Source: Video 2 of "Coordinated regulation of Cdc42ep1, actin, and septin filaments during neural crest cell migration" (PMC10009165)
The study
The authors use cranial neural crest explants from Xenopus laevis embryos, cultured on fibronectin, to ask what septin filaments do in cell migration and how they relate to actin.

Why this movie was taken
It is the septin-inhibited half of an actin disassembly-reassembly assay. Cells were treated with the actin polymerization inhibitor Latrunculin A (100 nM, 1 h) to remove actin filaments. It was then washed out and replaced by forchlorfenuron (FCF), an inhibitor of septin filament assembly (100 µM in the methods, 200 µM elsewhere in the text). The single grayscale channel shows actin filaments, probably by GFP-Utrophin, the paper's live actin marker, though the caption does not name it. Spinning disc confocal, one panel, one frame every 2 min, printed clock 0 to 58 min. Scale bar 20 µm.

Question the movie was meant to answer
What happens to actin structures over the hour after Latrunculin A is replaced by FCF?

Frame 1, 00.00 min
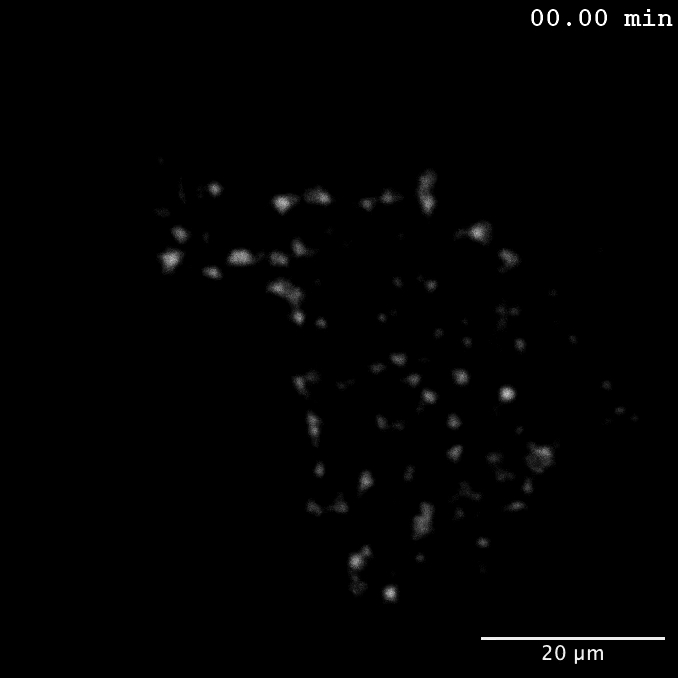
Cranial neural crest cells crawl over fibronectin by continually building and dismantling actin: branched networks push the leading edge forward, while contractile bundles anchored at integrin adhesions pull the body along. Septins, GTP-binding proteins that polymerize into filaments, are known from other cells to associate with actin bundles and help organize them, and Cdc42ep1 is a Cdc42 effector that binds septins. Latrunculin A sequesters actin monomers, so existing filaments are lost as they turn over. Washing it out frees those monomers, and the assay asks whether ordered actin can return when FCF disturbs septins. The study uses FCF as an assembly inhibitor, but in other systems it slows septin turnover and leaves enlarged, stable polymers (PMC4008567), so septins here may be frozen rather than absent.

At the start the actin network is collapsed. The actin marker, probably GFP-Utrophin, shows no stress fibres, arcs or continuous cortex, only isolated foci, mostly 1–2 µm across with a few stretched along the margin to 3–5 µm. These are probably drug-resistant remnants or actin aggregates, which are common in Latrunculin-treated cells. Many of the larger foci line up along what looks like the cell margin, with smaller ones scattered inside, so the actin has not gathered into one central clump. That layout spans roughly 50 µm, suggesting the cell remains spread and attached, although its membrane is unlabelled and I cannot exclude a neighbouring cell contributing. The foci may mark old adhesion or cortical sites from which filaments could regrow.

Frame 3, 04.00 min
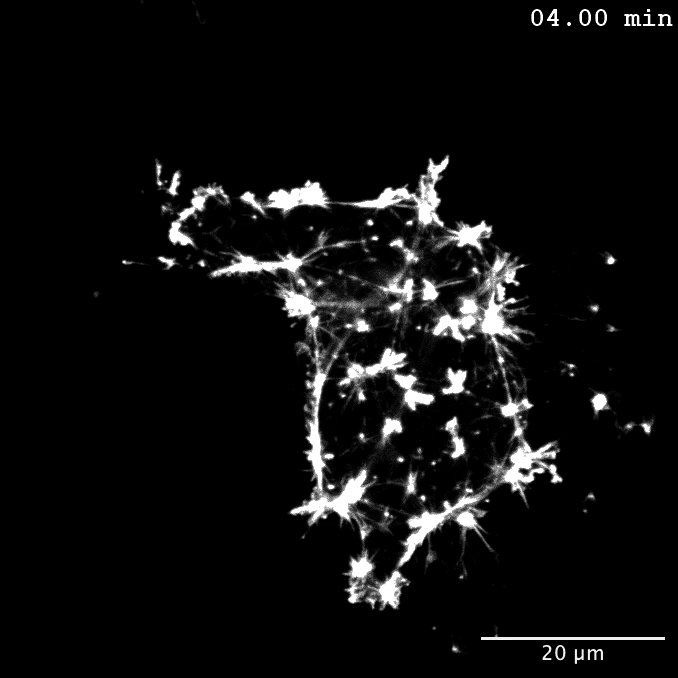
Actin polymerizes again within minutes of washout, and it does so from the surviving foci. By 2 min many foci have enlarged and some carry short spikes. By 4 min the larger ones are star-shaped asters, and nearly straight cables connect neighbouring foci along much of the cell margin. This supports the earlier guess that foci act as regrowth sites: released monomers probably add to leftover filament ends or to nucleators held there, such as formins or Arp2/3, and myosin may then draw the filaments into taut cables. The first frame is softer in focus, so some fine actin may have been missed there and the brightness jump overstates the gain.

Order lags behind assembly. The interior holds chunky clumps joined by a sparse mesh of thin filaments, without parallel stress fibres. FCF therefore does not prevent actin polymerization or early bundling, though it may not yet have disrupted the septins, which are not labelled here.

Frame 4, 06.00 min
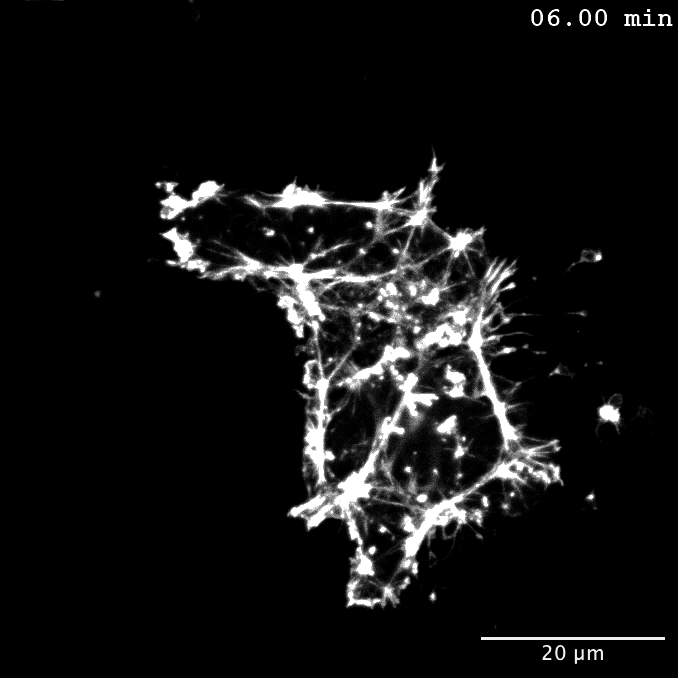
The cell is now linking its separate actin foci into a tensed network, so regrowth is giving way to bundling and contraction. A cable about 13 µm long now runs from the focus at the lower left corner through interior clumps that stood apart at 4 min, and another joins foci across the upper body. New filaments from neighbouring clumps probably met and were crosslinked and pulled straight by myosin II, though neither is labelled. Other interior clumps remain unincorporated.

The right marginal cable has thickened, straightened and moved inward by about 1.5–2 µm. Thin actin-containing strands extend outward from it, most simply retraction fibres still attached to fibronectin; the thicker fan at its upper end could instead be filopodia. Contractility thus seems to be recovering before broad protrusion.

The finer mesh is denser too, but the cables converge on nodes rather than forming parallel stress fibres. Without the control, I cannot attribute that pattern to septin loss.

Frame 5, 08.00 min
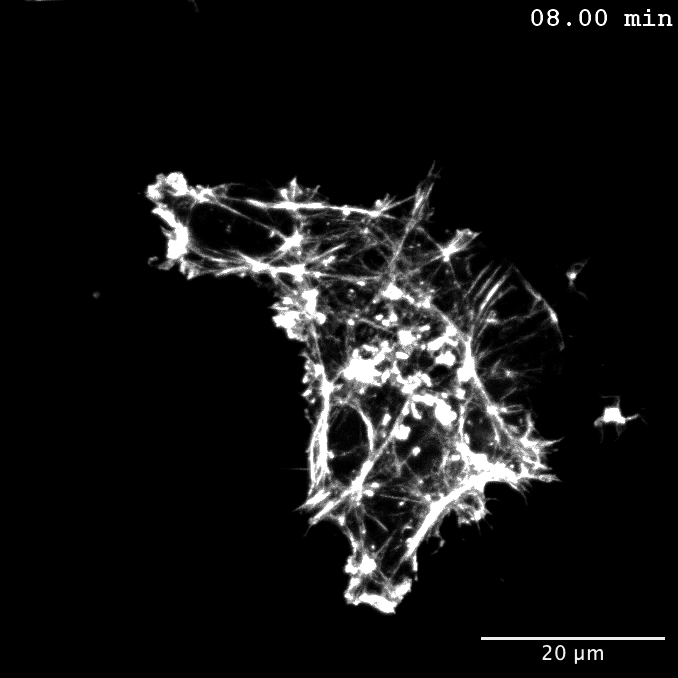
The cell has begun to protrude again. Beyond the right marginal cable, a fan about 10 µm deep now carries a thin curved actin edge, with radial bundles crossing it. The bundles at its upper end continue the fan seen at 6 min, which favours filopodia-like bundles there over retraction fibres. Arp2/3 branching probably drives the edge between them. Because the membrane is unlabelled, some of this sheet may already have been spread and only now refilled with actin, which would explain its fast appearance.

Actin is also shifting from foci into filaments. The upper-right and lower-left asters have shrunk, more fine strands cross the body, and the left cable has split into several roughly parallel strands. A new curved bundle encloses an actin-poor oval, perhaps shaped by tension or an organelle. Many remaining clumps crowd the cell centre, possibly swept there by contractile flow.

Under FCF, then, the cell can make protrusive actin and local parallel bundles, although its interior remains disordered.

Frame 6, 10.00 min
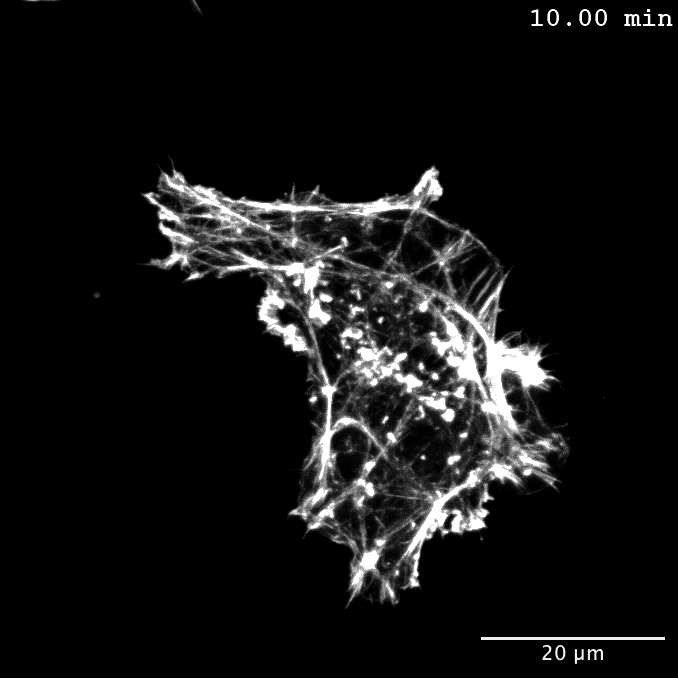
The cell is retracting its right sheet and converting actin there into contractile arcs. The thin edge seen at 8 min has pulled back by up to about 7 µm, and a dense, spiky mass now sits where the fan was, probably a folded or ruffling part of the sheet. Two isolated foci beyond the edge have vanished too. If they marked its old attachments, much of the sheet was already spread and the 8 min note overstated new protrusion.

A thick curved bundle has appeared about 2 µm outside the old right cable, which persists as a thinner inner strand. Collapsing sheet actin was probably compacted into this arc by myosin II.

In the upper-left arm, foci have given way to many roughly lengthwise bundles spanning a former gap, with spikes at its tip. Central clumps are fewer and the diagonal interior cable has faded, so actin is moving into peripheral bundles. Under FCF, local alignment is still possible.

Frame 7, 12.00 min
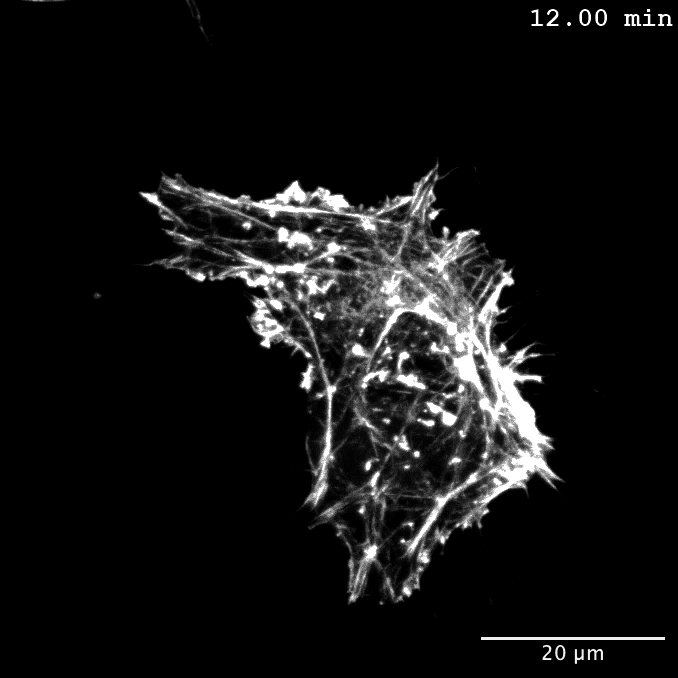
The cell is still contracting, gathering actin into thick bundles both along its right margin and around its centre. The spiky mass outside the right arc has gone, leaving separate spikes, while the bundles there have merged into a dense band running down to the lower right corner. The folded sheet probably collapsed onto this band, with some of its actin disassembling.

In the interior, the crowded central clumps are fewer. A new arched bundle about 10 µm across now curves over an actin-poor area, with bright fragments still inside. Myosin may have pulled clumps and cortical filaments together, perhaps over the nucleus, though nothing marks it. The small arch at lower left has disappeared, so such curved structures can be short-lived.

Protrusive activity continues locally: ruffle-like actin has appeared on the upper margin, while the left-side ruffle has shrunk. A fine mesh now fills the upper interior. Under FCF, actin is thus remodelling quickly, without settling into a cell-wide array of parallel fibres.

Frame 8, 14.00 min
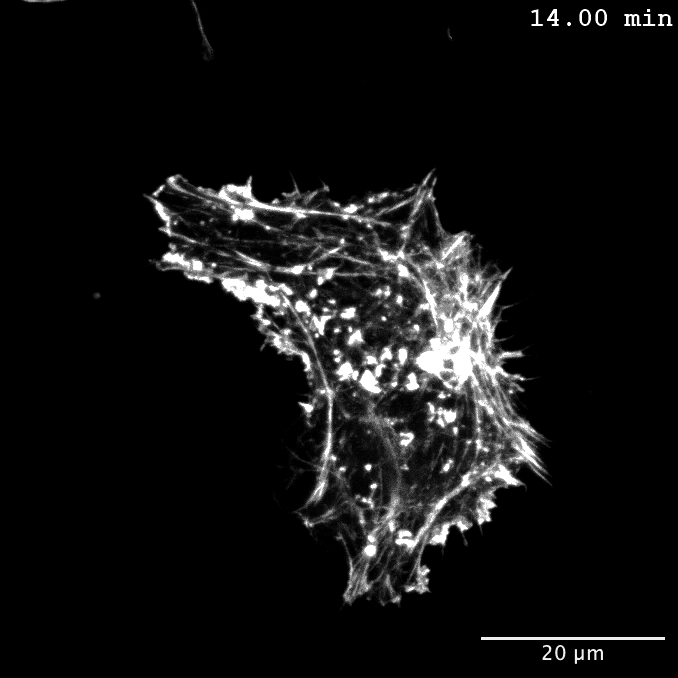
The cell has collapsed its new central arch and unpacked its right marginal band, so contraction is still breaking and rebuilding these structures within 2 min. The arch is gone, and a dense, perforated actin mass about 6 µm across now sits just inside the right margin, near the arch's former right end. Myosin tension probably pulled the arch and surrounding cortex there after one end gave way, although an inward-moving ruffle could also contribute.

The compact right band has opened into several roughly parallel bundles that splay toward the lower right corner. Meanwhile, the upper interior has lost its fine mesh and holds more compact clumps, probably from local contraction of the network, though a small focus shift could exaggerate this. The clumps are therefore not being steadily consumed into bundles, as I suggested at 10 min.

Small ruffles now line the underside of the left arm and the lower right margin, while the upper ruffle has moved or been replaced nearer the arm tip. Under FCF, order remains local and short-lived, but the long left cable persists.

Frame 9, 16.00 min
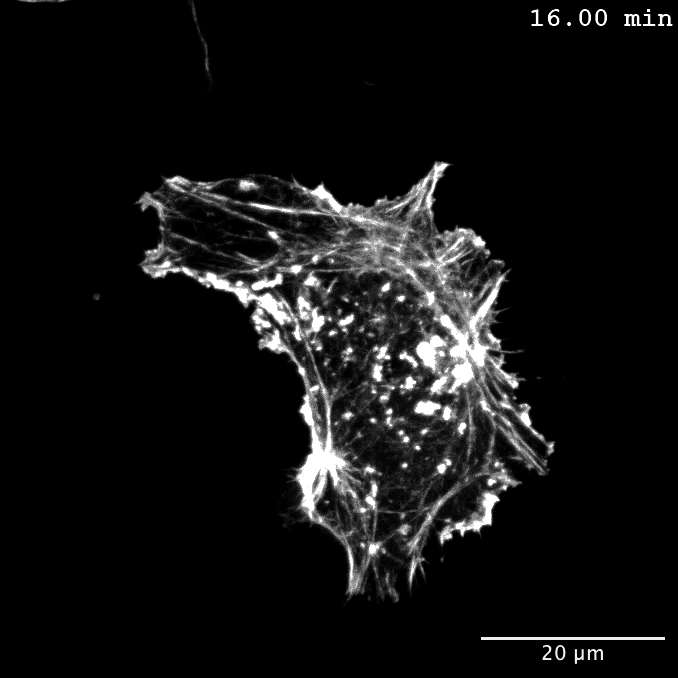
The cell is connecting its peripheral bundles into a longer contractile belt while breaking up its central aggregates. Bundles from the left arm now run through a newly dense meshwork across the upper body and join those on the right, which converge on a bright node. This weakens my 14 min view that order is only local. New filaments were probably crosslinked across the gap and tensed by myosin.

The perforated mass has split into lumps of about 1–3 µm beside that node, so it was a transient actin accumulation. Interior clumps are mostly smaller and the fine mesh has partly returned, through disassembly, fragmentation or a slight focus shift.

At the base of the left cable, now visibly two-stranded, the cell has built a large aster with radiating bundles, probably at an adhesion where tension concentrates, although a local ruffle could contribute. Concave edges at the arm tip and lower left, between actin-rich corners, also suggest tension between anchored points. FCF has not prevented longer-range bundling, but the fibres still follow the periphery and converge on nodes.

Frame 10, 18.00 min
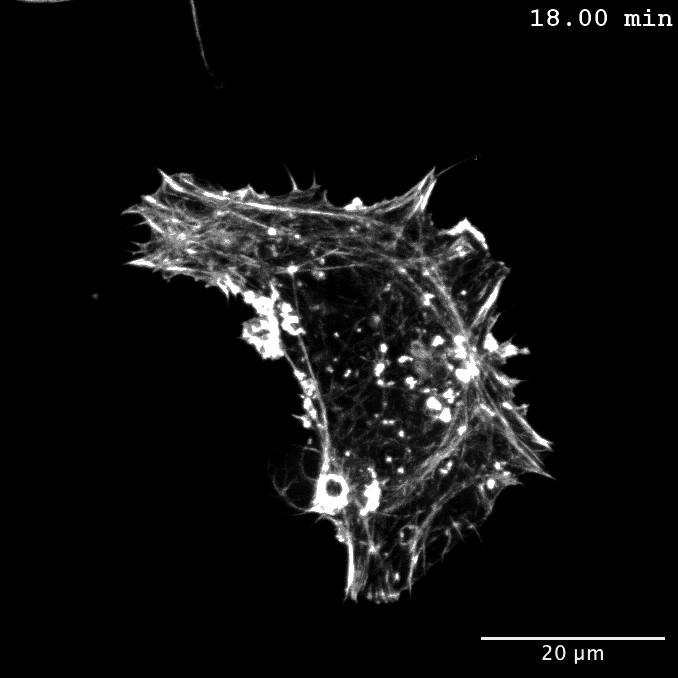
The cell is advancing its left arm while rebuilding the base of the left cable. The arm's concave tip has filled with actin mesh and extended short spikes about 2 µm farther out, probably through Arp2/3 branching with filopodia-like bundles. This is local protrusion alongside contraction, since the lower right ruffle has disappeared, leaving sparse spikes.

The large aster has reorganized into a thick ring about 4 µm across. This weakens my 16 min reading of a stable adhesion anchor, although the cable still ends there. A closing ruffle or macropinocytic cup is plausible, as is a contracted, curled bundle. Thin curved strands beside it outline a rounded bulge, perhaps a bleb rebuilding its cortex.

Interior clumps are again smaller and fewer, and a fine mesh is clearer between them. A broad bundle now curves from the right node toward the ring, while the left cable's inner strand reaches the upper belt. Under FCF, the belt is becoming more continuous around the cell body, but curved and clumped actin persists.

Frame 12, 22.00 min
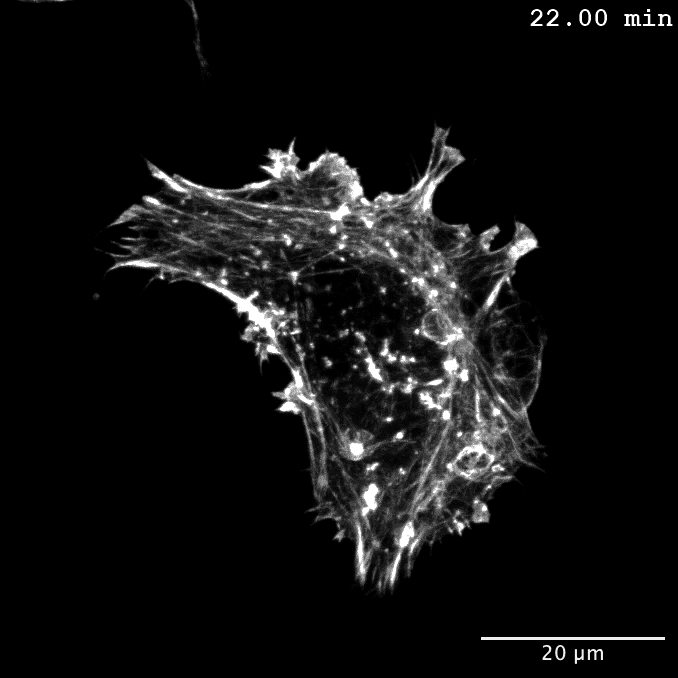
The cell is extending parts of its margin while rerouting its contractile bundles. Above the cell body, a low ruffle seen at 20 min has grown into a lobe about 4–5 µm tall by 22 min, and the upper-right corner has extended a forked process. Branched actin probably drives the lobe, with bundled filaments supporting the process.

The ring at the left cable's base collapsed by 20 min into a compact focus, which then moved inward. This fits a closing macropinocytic cup, though a contracting actin ring would look similar. Two fainter rings, about 3–4 µm across, now lie near the right side. The lower-left bulge has gone, and a similar dome with a thin actin mesh has appeared beyond the right margin within 2 min, strengthening the bleb interpretation.

The curved lower bundle has given way to straighter bundles running into the lower corner, so the 18 min note overstated progress toward a closed belt. The left arm has gained lengthwise bundles and its lower ruffle has compacted along the edge. FCF permits regional alignment, while interior actin remains clumped.

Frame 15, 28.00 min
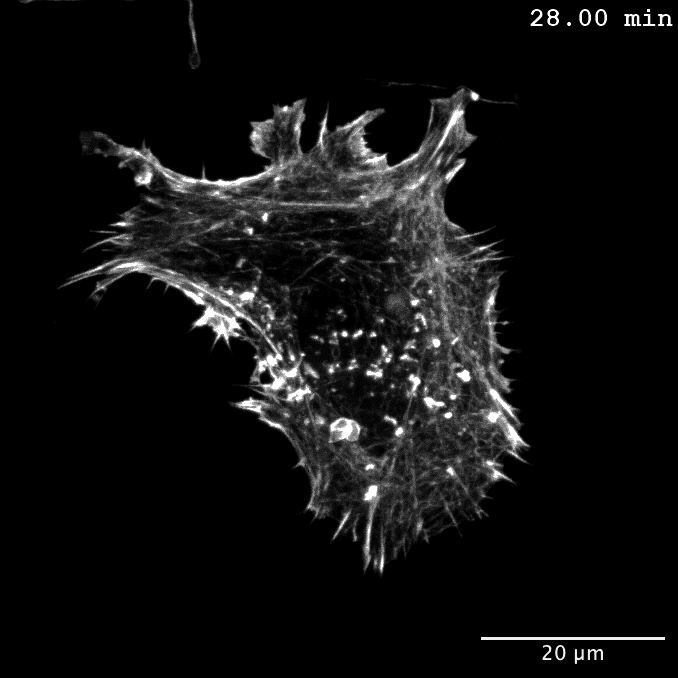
The cell is now spreading at its corners while tension along its margins draws the edges between them into arcs. Both tips of the left arm have reached about 5–7 µm farther out. Above the body, a sheet filled the gap beside the upper-right corner by 24 min, then withdrew by 26 min, leaving narrow lobes and a concave, bundled edge. The corner itself lengthened and now touches a fine external strand, perhaps from a neighbour. Rapid Arp2/3-driven advance probably persists only where adhesions hold.

The right dome was gone by 24 min, replaced by a spiky, bundled margin several micrometres farther in, consistent with bleb retraction. The two rings on that side vanished too, so they were transient. The focus that moved in from the left cable now looks hollow, about 3 µm wide, which modestly favours an actin-coated macropinosome.

Actin in the upper and lower body has shifted from clumps to fine mesh, but clumps persist centrally. The left cable's lower stretch has dispersed, so its persistence noted at 14 min did not last. Despite FCF, the network keeps filling in, without cell-wide alignment.

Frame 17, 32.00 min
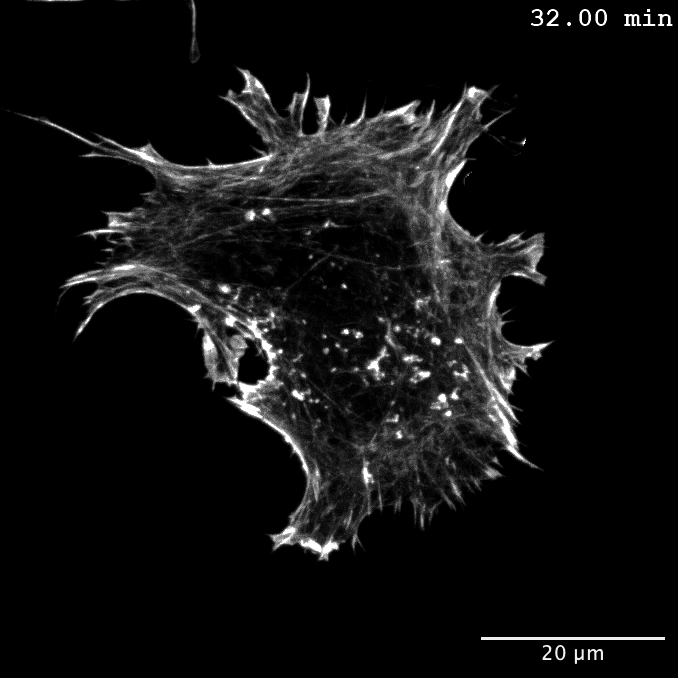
The cell is shifting protrusion between corners while strengthening its upper contractile belt. Above the body, an actin sheet filled the gap beside the upper-right corner by 30 min; by 32 min the upper body carries denser, roughly parallel bundles. Branched actin probably filled the gap, then was partly bundled by crosslinkers and myosin. Two processes have grown several micrometres from the right margin, separated by a concave edge, while a rounded lobe at the lower end became an actin-rimmed foot as neighbouring spikes withdrew. The left arm's upper tip narrowed as it reached about 8 µm farther out, suggesting filopodial extension or stretching.

The interior ring persisted at 30 min, then vanished, as expected if a macropinosome shed its actin coat, though leaving focus is possible. At the left cable's base, actin now surrounds an empty oval, probably a gap enclosed by joining protrusions rather than a vesicle. FCF still permits extensive regional bundling, but clumps remain centrally.

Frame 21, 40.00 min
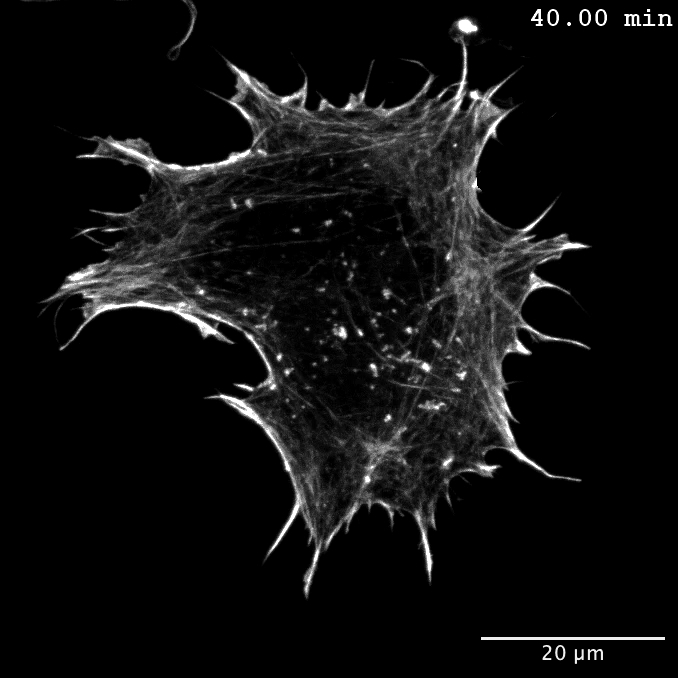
The cell is becoming star-shaped: contractile edges bow inward between attached corners while thin, actin-rich processes lengthen. The upper process on the right margin broadened by 34 min, then split into spikes, while the foot at the lower end narrowed to a curved spike by 38 min. Between these, on the lower margin, a lobe present at 38 min gave way to a spike reaching several micrometres farther out by 40 min. Filopodial bundling probably follows Arp2/3-driven spreading there, although retreating edges may leave some spikes as retraction fibres. The left arm's thin upper tip withdrew in stages, by 2–3 µm at 34 min and about 6 µm by 40 min, while its lower tip gained dense parallel bundles. The arm is thus shifting its hold from one corner to the other.

At the left cable's base, the bridging strands thinned and parted by 38 min, opening the oval to the outside and supporting the gap interpretation.

The cell keeps a broad actin band along the right side without clearly adding to it, and long fine bundles now cross the central interior. Its central aggregates are fewer and smaller, which fits their turnover better than simple fragmentation. Under FCF, the cell thus makes increasingly long bundles, but central actin remains sparse and clumped. A bright body beyond the upper-right corner appeared before a process reached it, so it may be a neighbouring cell fragment.

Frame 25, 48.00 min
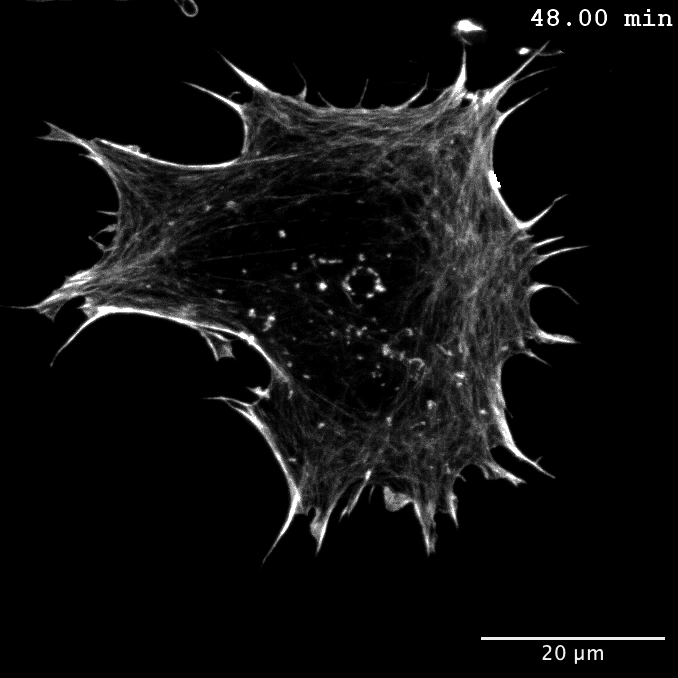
The cell is aligning the actin in its broad peripheral band while its centre stays sparse. On the right side the fine fibres have turned to run along the margin, and their alignment has roughly doubled since 40 min although the actin marker's signal there has not risen. The cell is therefore reorganizing existing actin, or balancing assembly with loss, more than filling the band; crosslinking and myosin tension probably pull the fibres parallel. The concave edge above the band has moved outward by about 2 µm, mostly by 44 min, so protrusion still outpaces retraction at that edge. The left arm's two tips reached about 3–4 µm farther, but a long lower spike withdrew by about 5 µm. The aster in the lower body dispersed into mesh and several fine central bundles faded, so the 40 min note overstated lasting bundle growth there.

In the centre, an actin ring about 3 µm wide appeared at 42 min, thickened lopsidedly around a smaller opening by 44, nearly vanished by 46, then returned at the same site as a beaded ring about 4 µm wide. Repeated actin coating of a macropinosome is plausible, but so is a podosome-like rosette. FCF has thus not prevented regional fibre alignment, but central actin still forms foci and short-lived rings.

